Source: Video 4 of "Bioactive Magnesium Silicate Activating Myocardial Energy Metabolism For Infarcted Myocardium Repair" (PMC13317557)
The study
The authors 3D-bioprint cardiac patches from heart muscle cells of newborn (1-3-day-old) rats in a gelatin methacryloyl hydrogel (GelMA), with or without magnesium silicate nanoparticles of three shapes, and test how the particles' shape and amount affect the cells.

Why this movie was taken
It is part of the functional testing of the patches in culture, here on day 4 (the day comes from the supplement; it is not printed in the frames). The patches were loaded with a calcium assay dye and filmed by fluorescence microscopy; green reports calcium in the cells, brighter when calcium rises. Seven labelled panels: GelMA alone (top); 2IR, 2NS and 2NT-GelMA (middle row); 4IR, 4NS and 4NT-GelMA (bottom row). IR = irregular particles, NS = nanospheres, NT = nanotubes; 2 and 4 are the particle percentage relative to GelMA mass. The patches are printed as a macro-porous network, with filaments 1.2 mm apart. No clock or scale bar is shown; the frame interval is not given.

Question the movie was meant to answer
What does the calcium signal do over time in each patch, and does it differ between particle shapes and amounts?

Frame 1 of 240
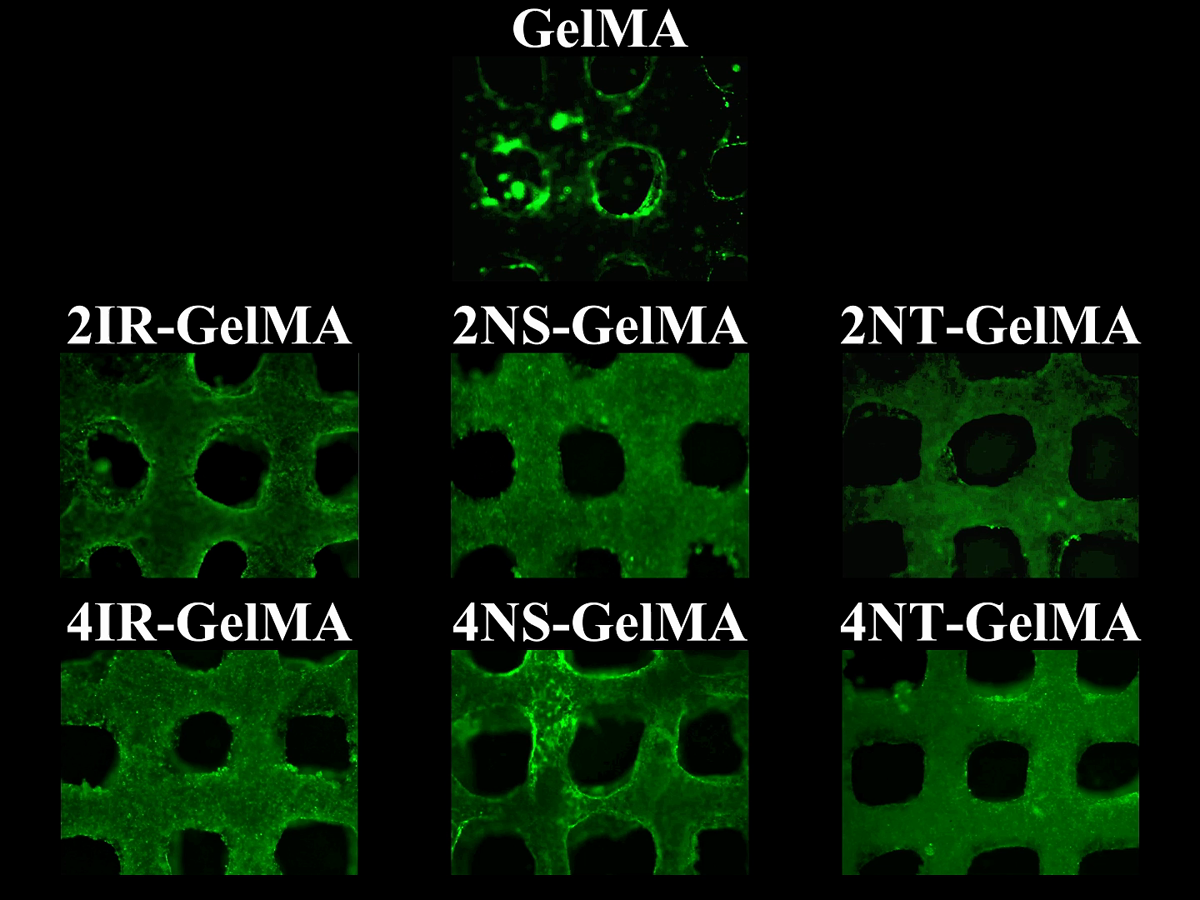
Each patch is a printed GelMA lattice carrying neonatal rat heart cells, which at this age can still beat spontaneously. In such cells, an action potential opens L-type calcium channels, the entering calcium triggers ryanodine receptors to release more from the sarcoplasmic reticulum, and the cell contracts; SERCA and the sodium-calcium exchanger then clear the calcium. Gap junctions pass excitation between touching cells, so a well-connected patch should flash as one. The movie tests whether that happens on day 4, and whether magnesium silicate shape or dose matters, perhaps through cell adhesion or released ions.

At this instant, the cells in GelMA alone give signal mainly as scattered clumps and thin rims around the pores, leaving the filaments mostly dark, so cells there are probably sparse or poorly connected. In the particle patches, calcium signal fills the filaments: finely speckled and fairly even in 2NS, 4IR and 4NT, stronger along pore edges in 2IR, dimmer and patchier in 2NT. In 4NS, elongated bright cells form a mesh in one strut and line the pores, suggesting spreading and contact. One frame cannot separate resting calcium from a transient, and dye loading, cell density or gel background also affect brightness.

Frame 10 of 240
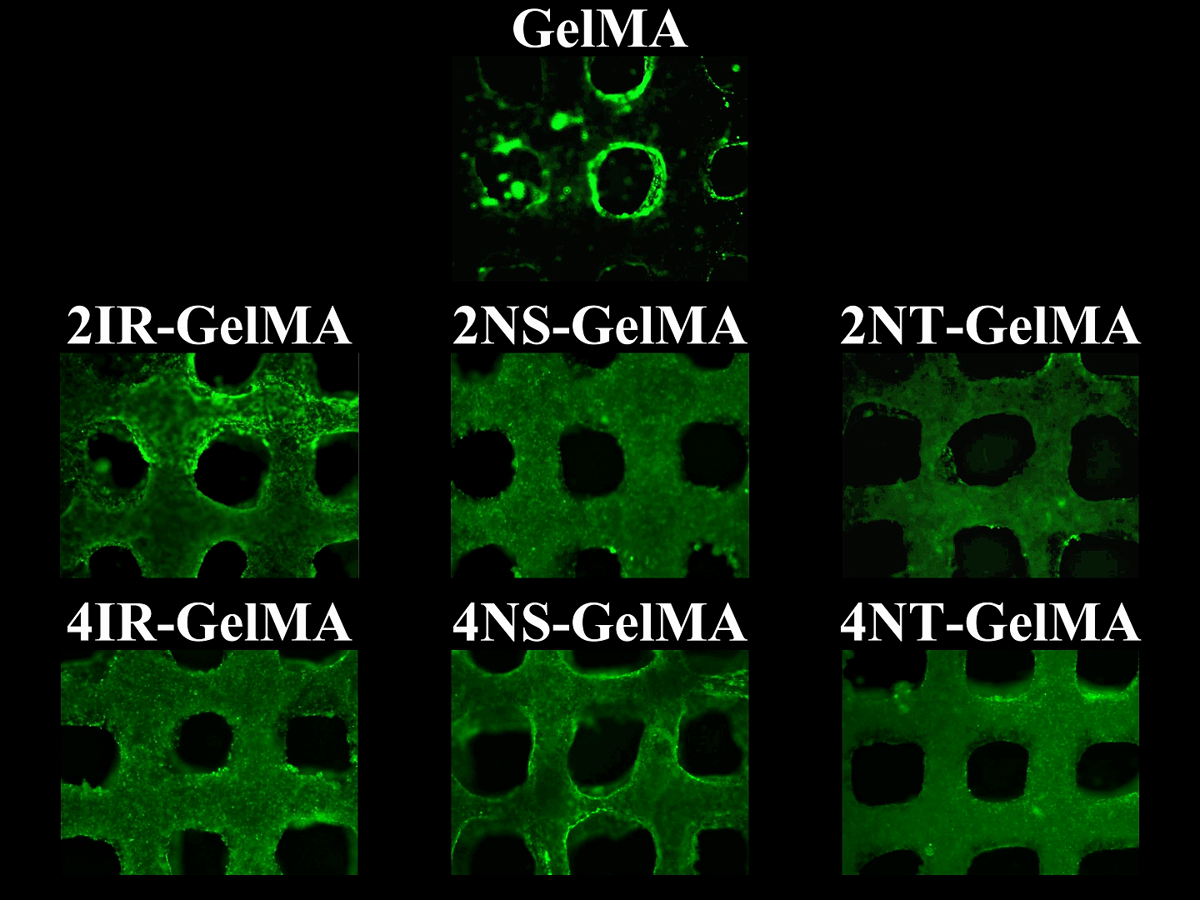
Calcium transients are now travelling through connected cells rather than firing everywhere at once. In GelMA alone, cells at a lower corner pore and one side pore are already high; calcium then rises around the central pore, next at the opposite side pore and last around the pore above, while the isolated clumps, already near the display ceiling, barely change. So the rim cells are better coupled than I suggested from the first frame.

In 2IR, calcium rises in a strut at the edge of the field, spreads into the adjoining junction, then reaches the next junction along as the first dims. That moving front fits excitation passed through gap junctions, each cell releasing its own stored calcium, although slower calcium waves remain possible without a time scale. The 4NS mesh was such a transient too: it fades from its strut as cells further along brighten briefly, and a new patch lights at another edge.

The other patches show weaker, local activity. 2NS loses the tail of one transient while a lower junction brightens, and single pore rims light in 2NT, 4IR and 4NT. Each patch is refreshed only about once every five frames, so fast sequences are blurred.

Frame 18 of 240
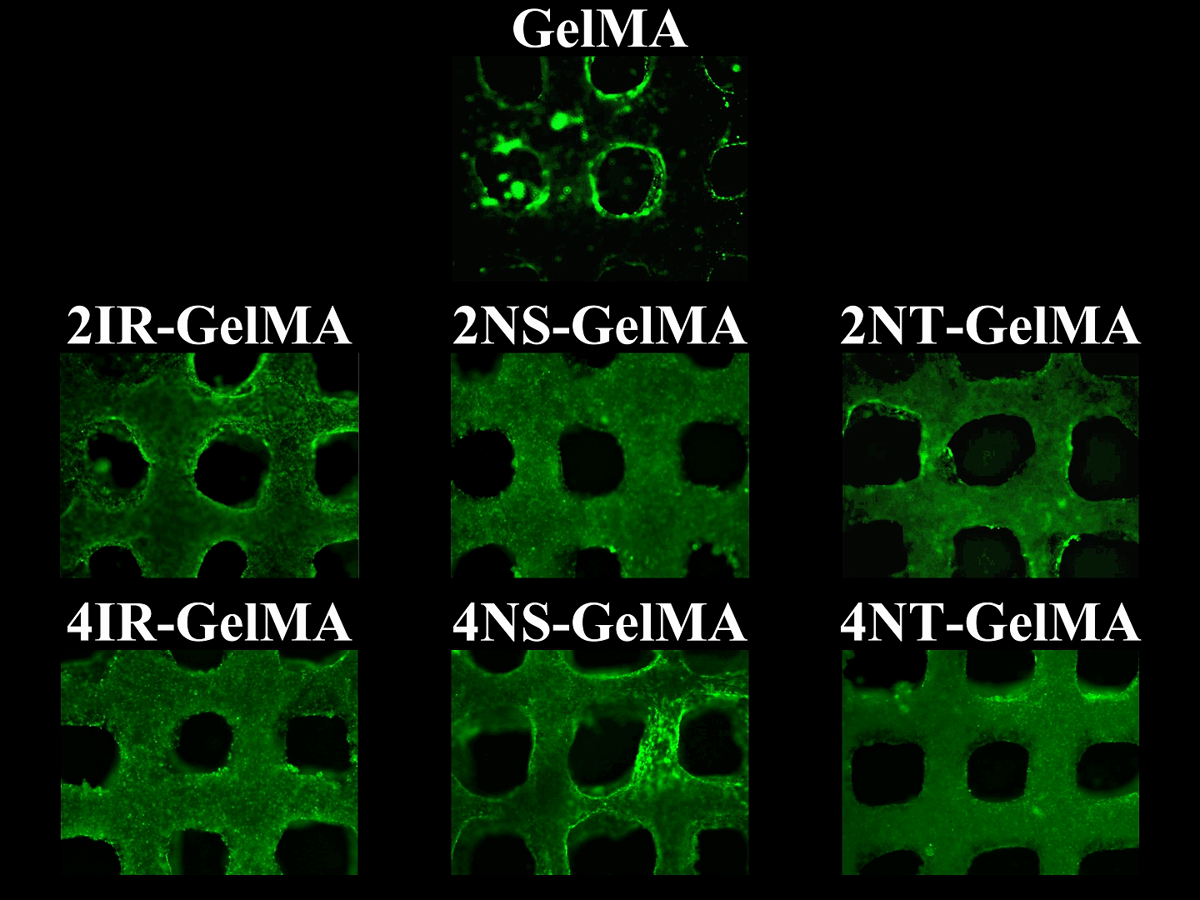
The 4NS cells are relaying a calcium transient from the edge of the field inward: the edge cells lit in the last note pass it along a pore rim, and the elongated cells of the adjoining strut then brighten one after another while the edge dims. Such an orderly path suggests electrical coupling through neighbouring cells, although this movie does not show the gap junctions directly.

2NT carries the event that began at an upper corner pore from rim to rim: the upper pore next, then the rims of both side pores, with the lower struts just starting. Either excitation is relayed along the rims, or separate sites fire in turn.

In 2IR, the front has passed and calcium is falling, presumably as SERCA and the exchanger clear it. GelMA alone also decays at the central and opposite side pores, while the lower corner pore and the clump-bearing side pore rise again severalfold, so its activity is staggered.

The remaining patches are active but weak. In 2NS, the lower junction and the strut above it brighten by about a quarter; in 4IR, a lower pore rim fades as cells at the opposite field edge rise; in 4NT, two upper pore rims light in turn.

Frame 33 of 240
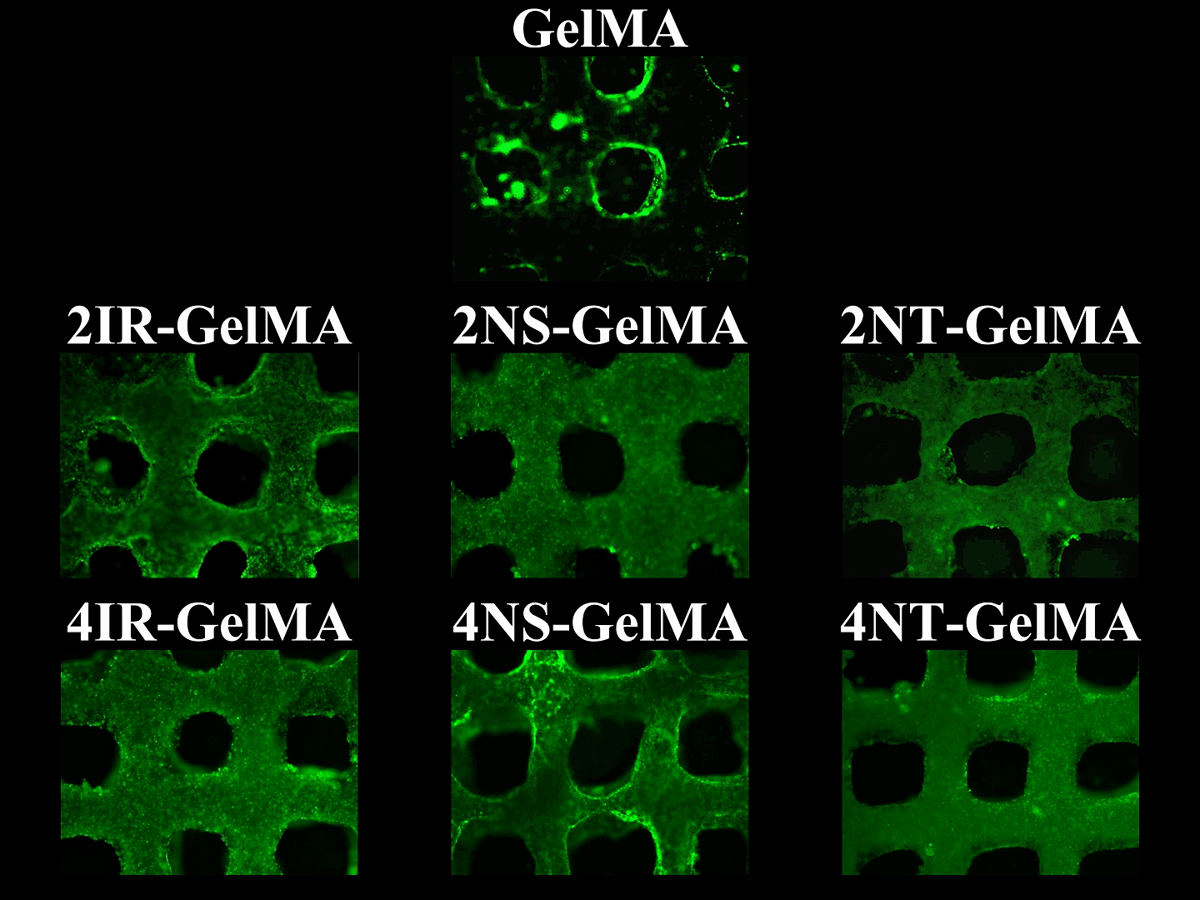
Several patches are now starting another calcium transient. In GelMA alone, the corner and side pores that rose in the last interval are followed by the central pore's rim cells, then the opposite side pore, and last the pore above. That repeats the earlier order, so one site, probably at or beyond the lower corner pore, paces these cells along a stable route, even with most of the filament dark.

In 4NS, the transient leaves its strut, continues through the next junction into the strut beyond, and dims. Before it has gone, cells near another edge of the field brighten and the elongated network below them lights up, probably a new beat or a second pacemaker. In 2IR, a pore rim at the field edge brightens and the neighbouring junctions follow.

2NT passes its transient to the lower rims as the upper ones fall. Calcium stays high for several frames in each place and falls first where it rose earliest; this slower decay fits clearance by SERCA and the exchanger lagging behind release.

4IR carries a weak transient from the field edge to a side pore, around the central pore's rim and into the strut beyond. 4NT brightens at the central pore's rim, then along the neighbouring strut. The 2NS event decays. Every patch has now shown some calcium activity.

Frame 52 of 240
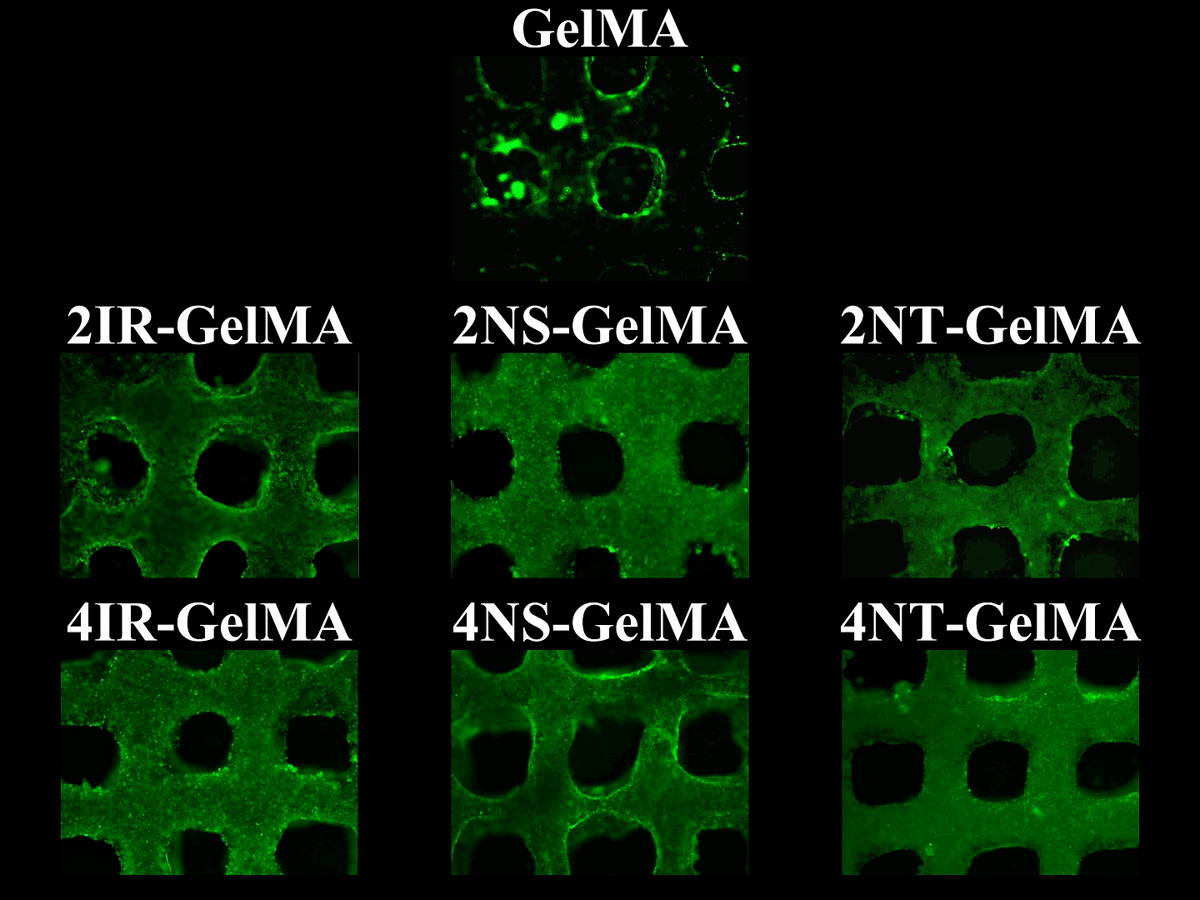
The 2NS cells now raise calcium across most of the patch. After staying level, the filaments brighten by about a quarter by the current frame, except in the strut on one side of the central pore, which is still dim. That lag suggests a fast-moving wave; a change in illumination would have brightened every part at once.

In 4NS, the first strut hands its transient to the junction below and on along the adjoining pore rim. The upper end of the second strut lights in the same recorded image, followed by cells at the field edge, before the network goes quiet. In 2IR, both lower junctions and the struts between them flare almost at once, then one strut beside the central pore decays slowly. The upper junctions that carried the first beat stay dim, so the two regions can fire separately.

GelMA alone relaxes after its upper pore peaks, while its clumps stay bright; they may not be cycling calcium, though they sit near the display ceiling. 2NT fires again from an upper side pore to the lower rims. The 4IR wave passes along the central pore's upper rim and through the lower struts, then fades. 4NT shows only weak, local rises at pore rims.

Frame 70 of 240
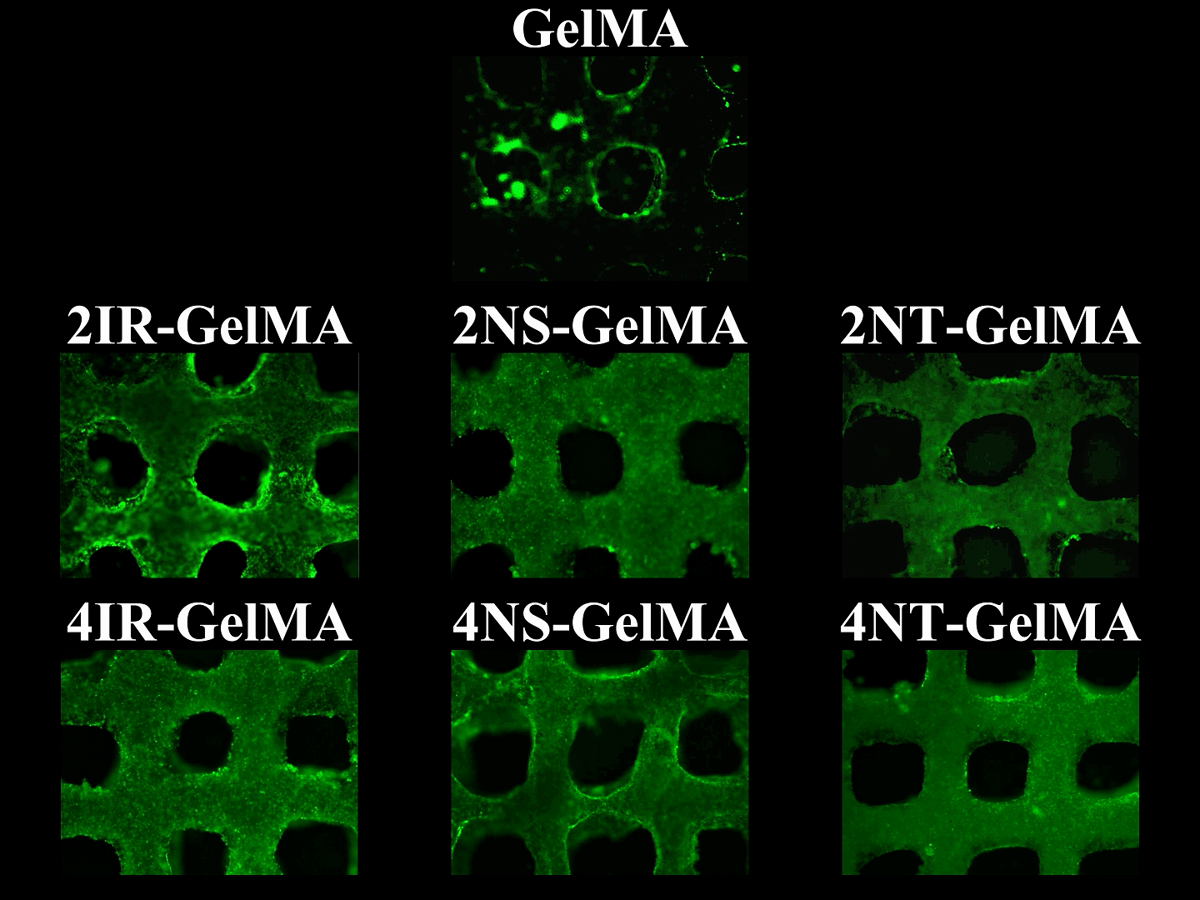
The 2IR lower region fires again after a quiet stretch, over the same territory as its last beat. Cells at an upper corner of the field and in one lower junction flare together; calcium then rises in the second lower junction and the strut beside the central pore while the first region starts to fall. The junctions above the central pore stay dim. The pause probably let calcium channels and ryanodine receptors recover and the stores refill, and the separated starts suggest more than one site or entry point.

In 2NS, the lagging strut fills and the whole patch then falls, completing a patch-wide transient.

4NT shows a wide event: the rim of an upper pore leads, then the central pore's rim, the neighbouring strut and the filaments around them rise by about 20-40% and decay. In 4IR, a strut and junction beside the central pore brighten, and the pore's upper rim follows. In 4NS, cells at the field edge and along the strut beside them brighten, the start of another relay. 2NT's upper rims fire in turn. GelMA alone ends slightly dimmer.

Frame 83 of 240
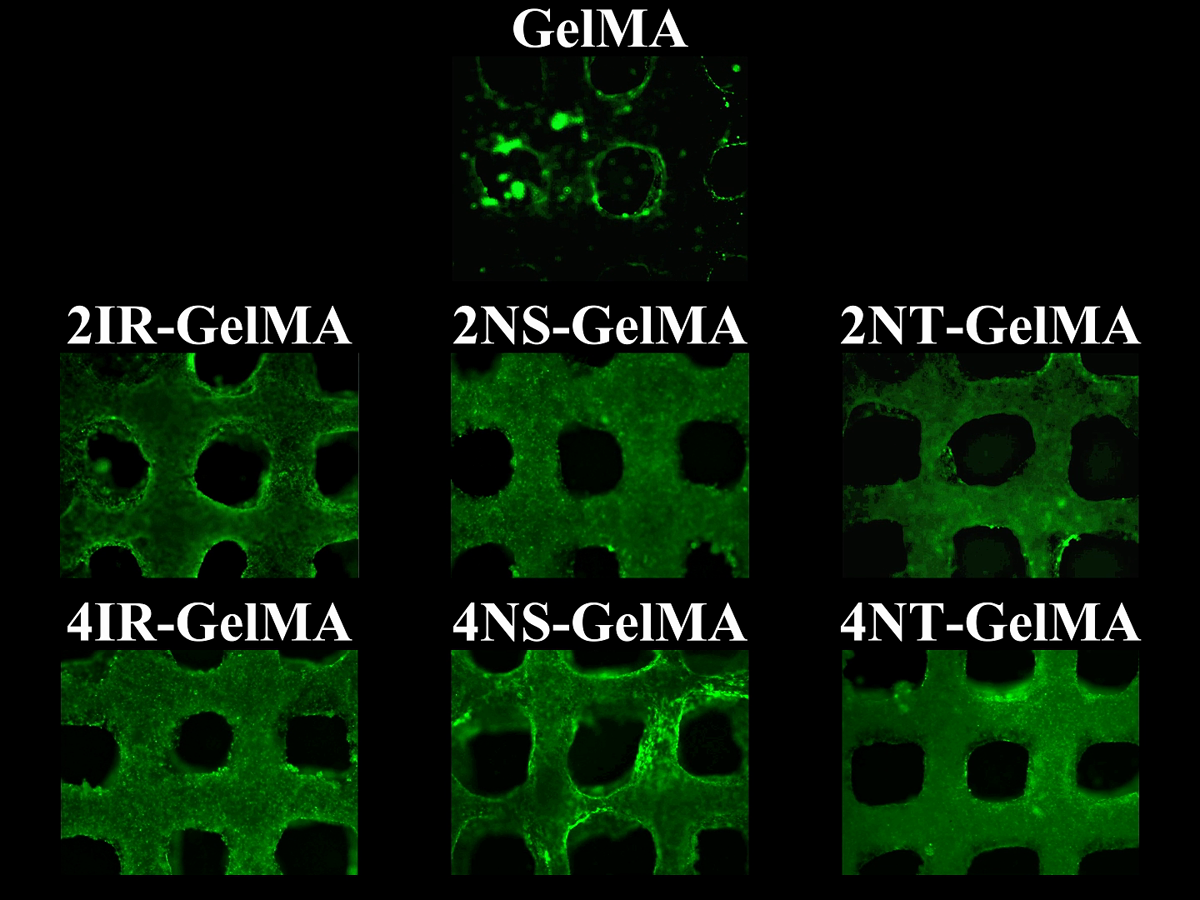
The 4NS cells pass another transient from strut to strut around the central pore. The elongated cells in one strut light up abruptly after a quiet moment, and as they fade, the junction below and the strut across the pore brighten. The second strut is strongest now, together with cells toward the nearby field edge. Gap-junction coupling would explain this order, although the second strut begins early enough that a separate pacemaker there is possible. Cells at the opposite field edge are also bright, perhaps starting another beat.

In 2IR, calcium falls gradually throughout the interval after its rapid rise, probably because SERCA and the exchanger clear calcium more slowly than the stores release it.

4NT fires widely again: an upper pore rim is brightest, with the central pore's rim and the same neighbouring strut raised, so this territory is probably one coupled region. In 2NT, an upper strut brightens, then an upper corner rim and a lower pore rim. The 4IR cells recover from their last wave. GelMA alone and 2NS show no new transient, so 2NS has not yet repeated its patch-wide rise.

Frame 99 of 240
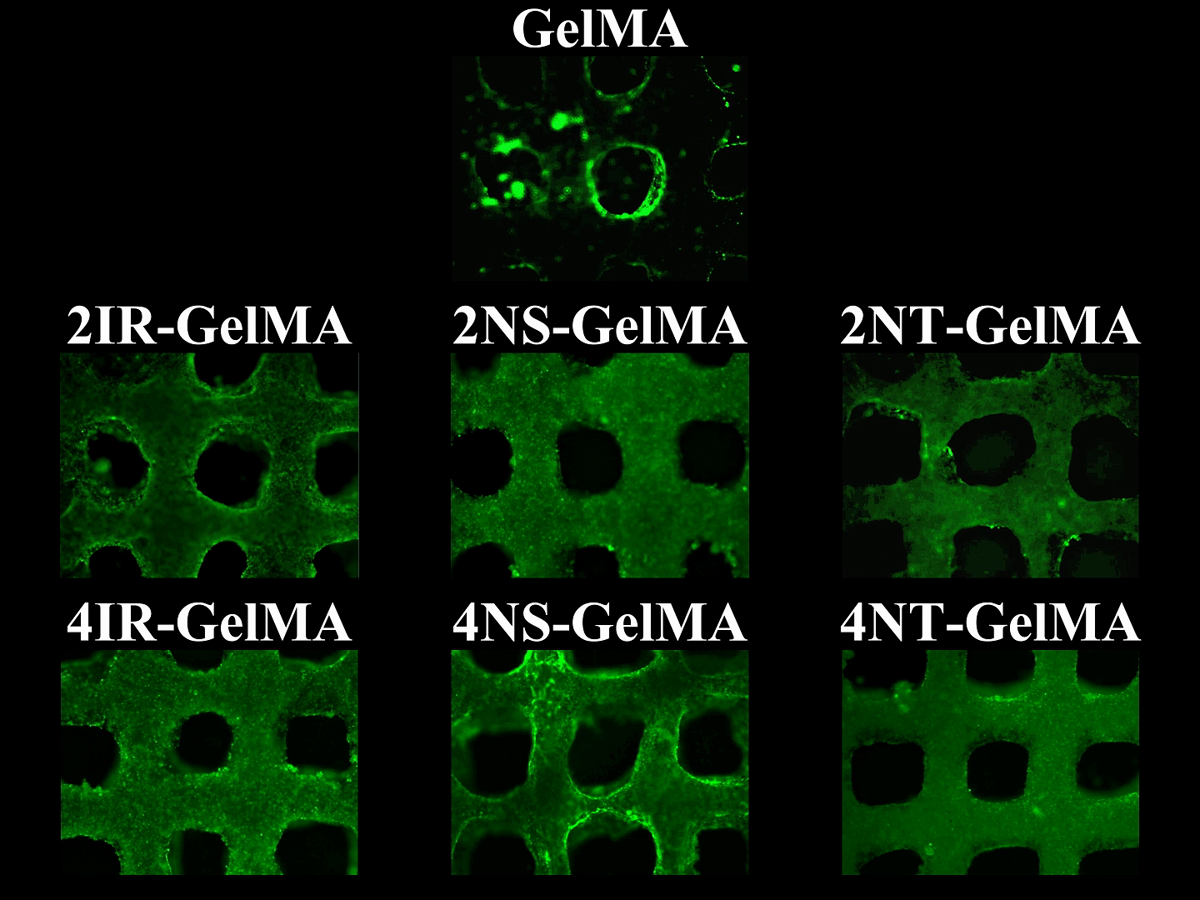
The 2NT cells fire in a long sequence. With an upper corner rim already high, calcium rises beside a lower pore and then peaks there and along a neighbouring side pore. As these fade, the rim of an upper pore brightens, and finally a strut on the far side of the central pore. Either excitation takes a slow, winding path through patchy coupling, or several pacemakers fire independently.

In 4NS, the bright strut recovers while the elongated network in the strut diagonally above, at the field edge, lights up, followed by the strut below the first. The lower strut fits onward conduction, but the upper one probably received a separate wave, since it fades and then lights a second time.

GelMA alone fires again after a long rest: the lower corner pore flares, and the central rim follows about five frames later. This repeats the earlier order and supports a site at or beyond that corner.

4IR repeats its last route, from the strut and junction beside the central pore to the pore's upper rim. In 2NS, a lower junction fires alone, and one upper filament is now rising. 2IR shows only a brief flare at a lower pore rim. 4NT decays, apart from one upper corner rim.

